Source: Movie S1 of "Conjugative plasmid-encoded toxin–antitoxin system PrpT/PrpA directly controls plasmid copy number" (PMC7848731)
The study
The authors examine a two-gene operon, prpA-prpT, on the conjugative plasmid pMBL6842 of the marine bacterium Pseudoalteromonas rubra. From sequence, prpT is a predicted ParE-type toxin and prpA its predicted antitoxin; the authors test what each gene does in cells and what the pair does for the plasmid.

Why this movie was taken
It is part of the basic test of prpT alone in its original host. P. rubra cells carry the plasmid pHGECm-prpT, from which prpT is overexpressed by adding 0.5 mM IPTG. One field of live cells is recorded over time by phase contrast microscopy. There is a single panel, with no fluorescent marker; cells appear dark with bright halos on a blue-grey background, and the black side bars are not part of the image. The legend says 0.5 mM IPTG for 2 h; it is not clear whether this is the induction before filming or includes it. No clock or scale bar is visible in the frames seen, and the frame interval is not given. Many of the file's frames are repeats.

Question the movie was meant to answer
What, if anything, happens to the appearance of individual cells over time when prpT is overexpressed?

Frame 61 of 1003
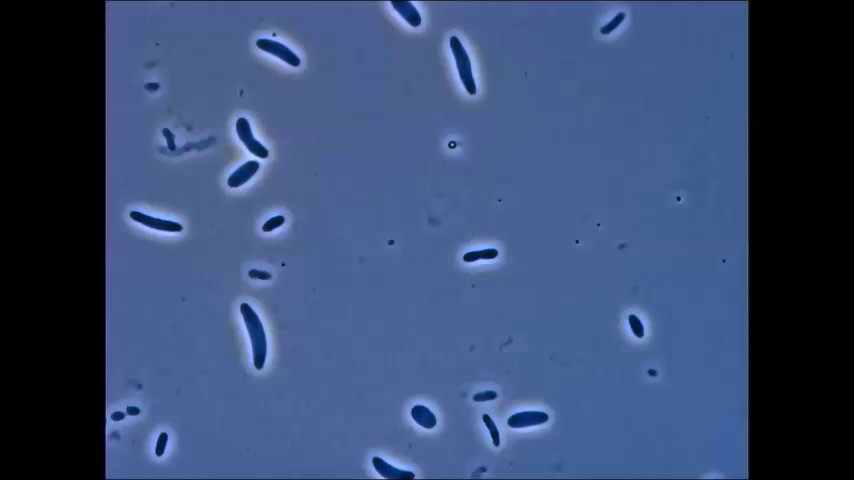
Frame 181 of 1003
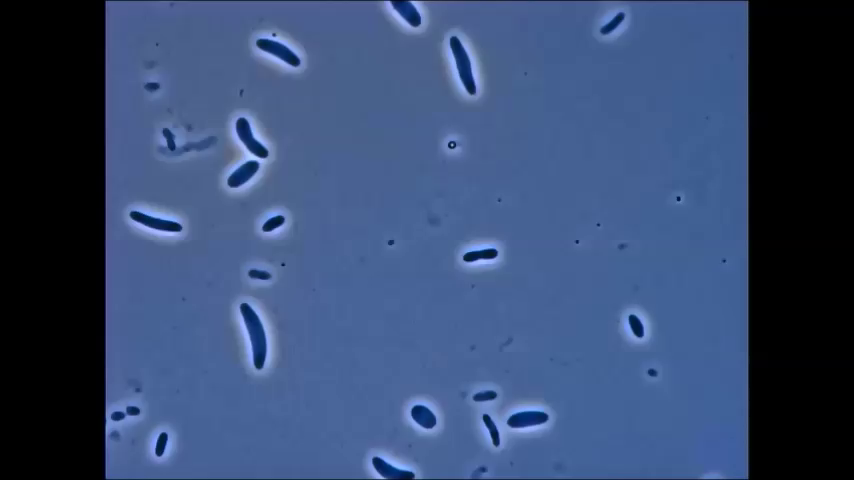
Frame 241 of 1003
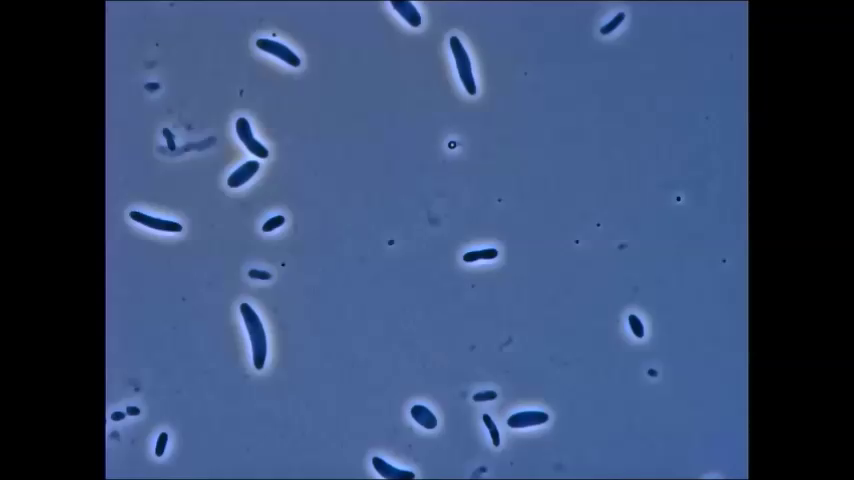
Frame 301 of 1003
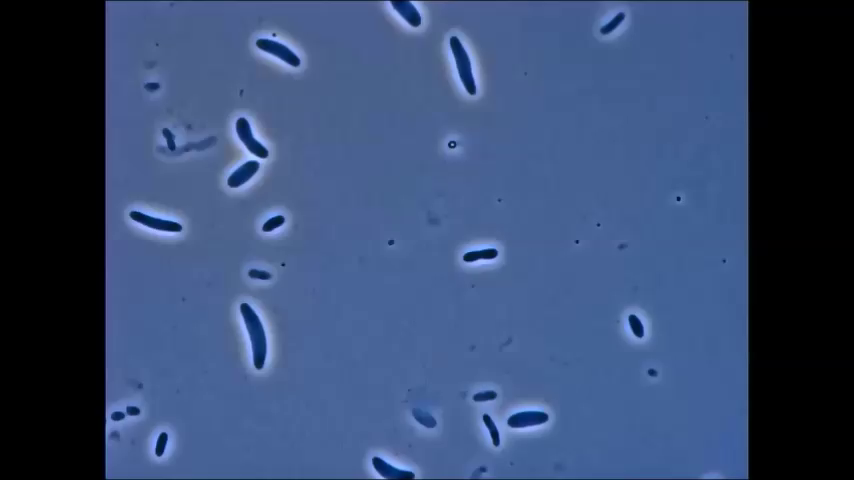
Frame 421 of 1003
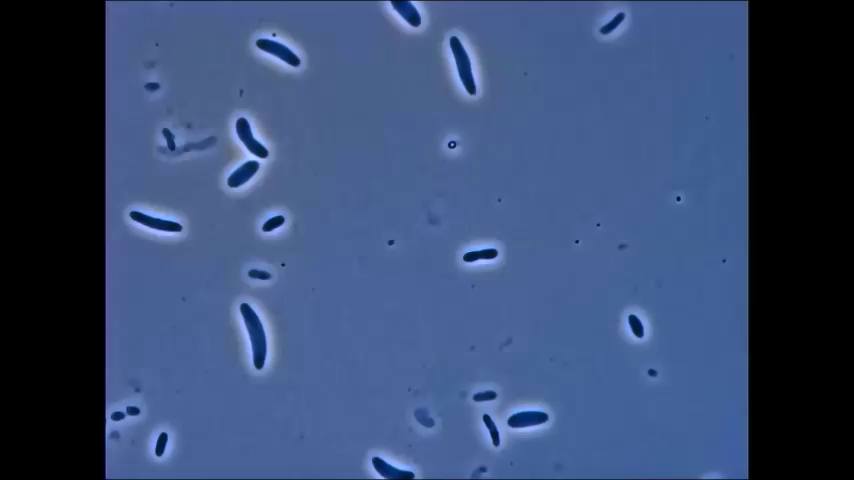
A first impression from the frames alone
One-sided bulge appears at the later rupture site, after a change of shape without gain in area. Seen: the oval cell becomes about 7% longer and 6% narrower with its projected area unchanged (about frames 215-241). One flank then pushes out into a shoulder (about 261-281), and the cell opens at that shoulder between 287 and 289. Known: ParE toxins studied elsewhere act on gyrase and often give filaments, so a focal envelope failure is not their simplest predicted outcome. A phage endolysin that digests the wall broadly often rounds a rod first. Inference: the wall yielded locally for a resolvable time before bursting, so wall weakening at one site, rather than loss of membrane integrity alone, is the likely last step. Where this weak site comes from is unexplained.

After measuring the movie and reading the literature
Bacterial cell bulges on one side before bursting
One marine bacterium making a plasmid toxin lengthened and narrowed, then pushed out a small bulge on one side and burst there, while a second cell also lengthened and narrowed before bursting but showed no bulge; bursting of this kind is already known from wall-targeting drugs and phages.

Missing tests come first: there is no wall label, osmotic support, uninduced or empty-vector movie, or prophage/recA mutant. Shape is seen; cause and mechanism are untested.

The observation is real in one cell. The oval cell is stable for over 200 frames, then becomes 6.8% longer and 5.9% narrower at nearly constant area, while 19 other cells change by at most 1.5% in any measure. The refreshed frame 241 shows this without a bulge. The flank near one pole then moves out by up to 1.8 px; the 19 others move out by at most 0.35 px. The cell opens between 287 and 289, with ejecta on the bulge side, and keeps its contrast until then.

Does it repeat? The movie has two lysing cells. The second, cut by the frame edge, also lengthens and narrows before debris appears (tip out 2.4 px, flanks in 1.1-1.25 px, frames 601-719). It shows no outward flank movement, loses 3.7% of its visible area first, and then drains slowly. So lengthening with narrowing precedes rupture in 2 of 2 lysing cells and the bulge in 1 of 2. No general rule about bulging follows.

The first reader concluded that the wall yielded at one site. For the oval cell this fits best, but a membrane-led leak remains possible for the second. The reader also took the lack of rounding as evidence against endolysin-like lysis. That does not hold firmly: the oval cell is the widest whole cell throughout, and phage-infected E. coli often become prolate spheres before lysis. The second cell is wider after the splice at 561/563, but other outlines also shift there, so I give this little weight. Small sidewall blebs before lysis are known in a lambda lysis mutant.

The paper shows this cell in Fig. 2D and reports rupture within seconds, but its panels skip the bulge. It says ghost cells go on to lyse; the two arrowed ghost cells do not lyse in the movie. Fig. S3 adds growth arrest in P. rubra and one filamentous E. coli cell.

Bulging and bursting after wall failure are well known. What is left is a small new case under a ParE-family toxin. Movies with and without IPTG, with empty vector, and with osmotic support would decide whether it is a rule and whether PrpT causes it.

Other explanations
1. Roll or tilt (15% for lengthening/narrowing; under 5% for the bulge). For: area nearly unchanged in the oval cell. Against: a roll alone would not lengthen, a tilt alone would not narrow an axisymmetric cell; repeats in the second cell; bulge side is breach side in 1 of 1 bulging cell.
2. Membrane permeabilisation without wall failure (15%). For: small brightening before the burst (54.5 to 56.5); the second cell shrinks and drains slowly without a bulge. Against: abrupt one-sided burst of the oval cell.
3. Direct wall-synthesis failure, beta-lactam-like (15%). For: bulging in seconds is known. Against: there swelling to lysis takes minutes; no wall target is known for ParE toxins.
4. Lysis not caused by prpT (handling, light, osmotic shift on the slide; 20%). For: only 2 cells lyse, no control movie. Against: prpT induction lowers viable counts and stops growth in P. rubra (Fig. 2B, S3A).
5. Compression or focus artefact (under 3%). Against: refreshed frame 241, and 19 neighbours.
Rivals 1-5 overlap in part, so the figures are not meant to add to 100%.

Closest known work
Nearest: PMC8289217 (passages opened). T4/T7-infected E. coli lyse at pole, mid-cell or after rounding, most often to a prolate sphere. Same: oval cell, abrupt lysis. Differs: phage infection; no re-lengthening in the passages read.
PMC10865782 (passages opened): uniform endolysin shortens and widens rods; in spanin mutants with EDTA, polar and smaller sidewall blebs form before lysis. Same: a small side bulge before lysis. Differs: defined phage genes.
PMC4834629 (passages opened): P. aeruginosa rods round within seconds, then explode by a prophage endolysin. Differs: full rounding.
PMC8958291 (passages opened): Paracoccus rods explode by prophage genes after DNA damage without forming round cells.
PMC8372035 (passages opened): beta-lactam bulging in seconds, lysis in minutes.
PMC10714810 (passages opened): local wall bulging by an engineered lysin, dependent on turgor.
PMC11925232 (passages opened): ParE inhibits gyrase, SOS, filaments; no bulging lysis in passages read.
PMC13393414 (passages opened): endolysin-mediated explosive lysis after DNA damage; endolysin foci toward the poles.
PMC9731233 (passages opened): PrpTA structure; no lysis imaging in passages read.
Left as new: the same class of event under a ParE-family toxin in its own host, with brief lengthening and narrowing before the breach (2 of 2 cells).

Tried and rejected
Compression, drift, focus: rejected by 19 neighbours and refreshed frame 241. Gradual large leak in the oval cell: rejected. Bulge in the second lysing cell: looked for, not found; flanks move only inward. The same outline measurement detects the oval cell's bulge at 1.8 px, so it can see such a bulge, but part of the second cell is out of view. Widening of the second cell across the splice: larger than controls (3.0 against 1.6 px) but confounded, so no longer used as main evidence. Literature for ParE toxins with bulging lysis: none found.

